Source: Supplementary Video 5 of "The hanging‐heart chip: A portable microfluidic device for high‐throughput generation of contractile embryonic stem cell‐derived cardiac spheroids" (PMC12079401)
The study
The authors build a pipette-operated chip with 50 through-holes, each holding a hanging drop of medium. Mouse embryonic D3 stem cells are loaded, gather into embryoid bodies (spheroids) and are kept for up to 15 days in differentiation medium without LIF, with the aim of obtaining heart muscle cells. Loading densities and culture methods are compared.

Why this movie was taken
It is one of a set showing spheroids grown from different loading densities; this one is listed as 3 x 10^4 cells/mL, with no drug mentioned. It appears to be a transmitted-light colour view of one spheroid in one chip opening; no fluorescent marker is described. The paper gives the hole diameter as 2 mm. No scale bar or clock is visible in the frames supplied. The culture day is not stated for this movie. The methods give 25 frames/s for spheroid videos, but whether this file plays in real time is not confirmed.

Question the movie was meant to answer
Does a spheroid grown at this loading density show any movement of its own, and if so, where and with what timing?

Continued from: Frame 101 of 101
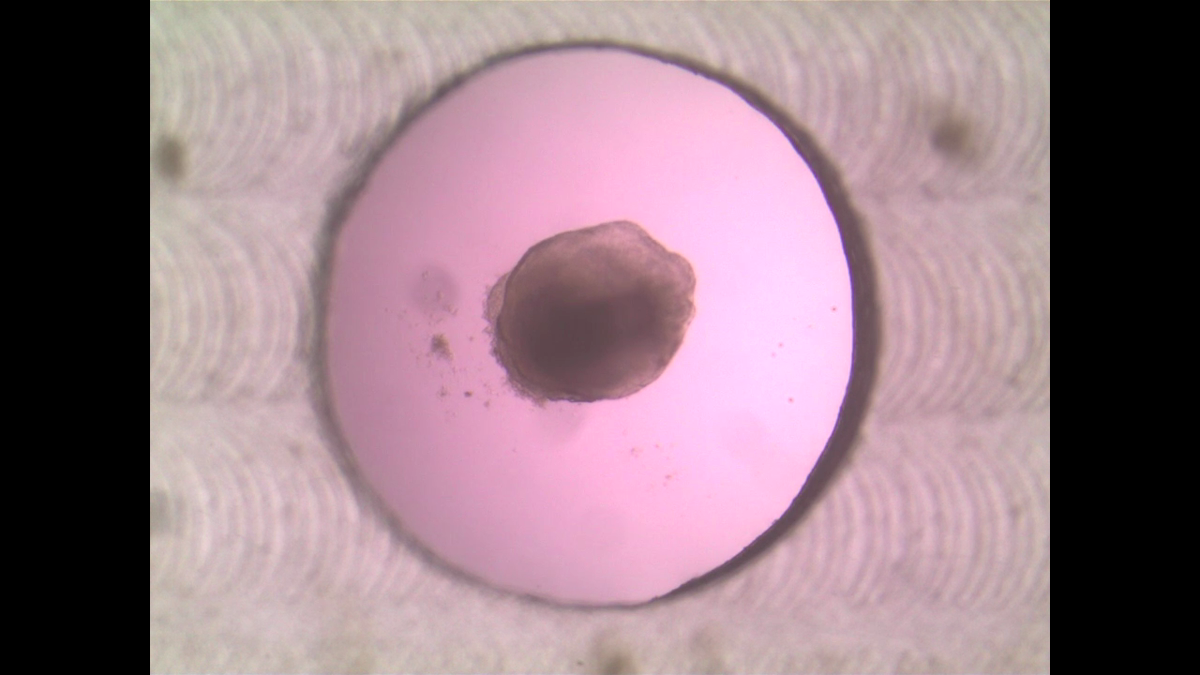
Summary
This embryoid body is a cohesive mass of mouse embryonic stem cells, about 0.7 mm across if the opening is 2 mm. In other embryoid bodies without LIF, some mesoderm becomes cardiomyocytes: spontaneous action potentials raise calcium, sarcomeres shorten, gap junctions spread the beat, and calcium reuptake lets the tissue recoil.

Here the tissue contracts again and again, from frame 4 to frame 100, and returns to the same resting shape each time. In a full beat (for example frames 12, 33, 51, 64, 69 and 92) the paler lobes move about 4 µm inward, the shed cells beside the ragged flank move 7 to 8 µm toward the tissue, and the long axis shortens by about 0.6%. The chip rim and the particles below do not follow. Other frames catch partial pulls: mainly the flank at frames 7, 28, 41, 82 and 100, mainly the lobes at frames 9, 48 and 84. Each pull occupies a single frame, so rise and relaxation are not resolved.

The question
Yes, this spheroid moves on its own. The movement recurs, recoils fully, and draws opposite ends together around a fixed rim; stage drift, a jolt or periodic encoding would not do all of this. It is strongest along the line from the lobes to the ragged flank, and small enough to be missed by eye. Contraction by cardiomyocytes is the likely cause, though no marker or calcium signal reports it.

Timing is only partly answered. The visible pulls fall two to five frames apart and fit one nearly steady rhythm of about two beats per five frames, with many beats lost between frames; other rates could look the same at such sparse sampling. At 25 frames per second this would approach 10 beats per second, far above the roughly 40 to 70 per minute reported in other mouse stem-cell-derived cardiac cultures (PMC4575154, PMC5744947). In the same paper's recording before isoproterenol (0 µM group), a contraction spans four to five frames and recurs about every 20. The present file is therefore probably sped up or thinned, and gives no rate in beats per minute.

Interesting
The two ends do not move strictly in step. Contraction may spread from one end to the other, or the shed cells may lag because fluid or strands pull them. The mismatch is clear; which end leads is not, because sparse sampling can reverse the apparent order. Fast calcium imaging, compared with high-speed tracking of the margin, would separate electrical spread from mechanical delay.

The shed cells move farther than the ragged margin beside them, then return. They may be tethered by matrix or dead-cell strands, or ride on fluid that flows in and out with the tissue. Adding free beads to the drop, or digesting DNA and matrix strands, would test this.

Across the movie the spheroid also turns slowly, by about half a degree, the nearby shed cells move the same way, and particles on the lobes' side drift nearly 20 µm while the rim stays still. Slow flow in the drop is the likeliest cause. It is gradual and one-way, so it is easily told from the beats.

Thin, paler lobes lie opposite the ragged flank, while the darkest tissue sits off-centre. The lobes could be early cysts lined by endoderm, and the dark region could be thicker, oxygen-poor tissue; these identities are guesses. Sections stained for cardiac troponin T, SOX17 and a hypoxia probe would show whether the contractile cells lie near the lobes or deep in the mass.

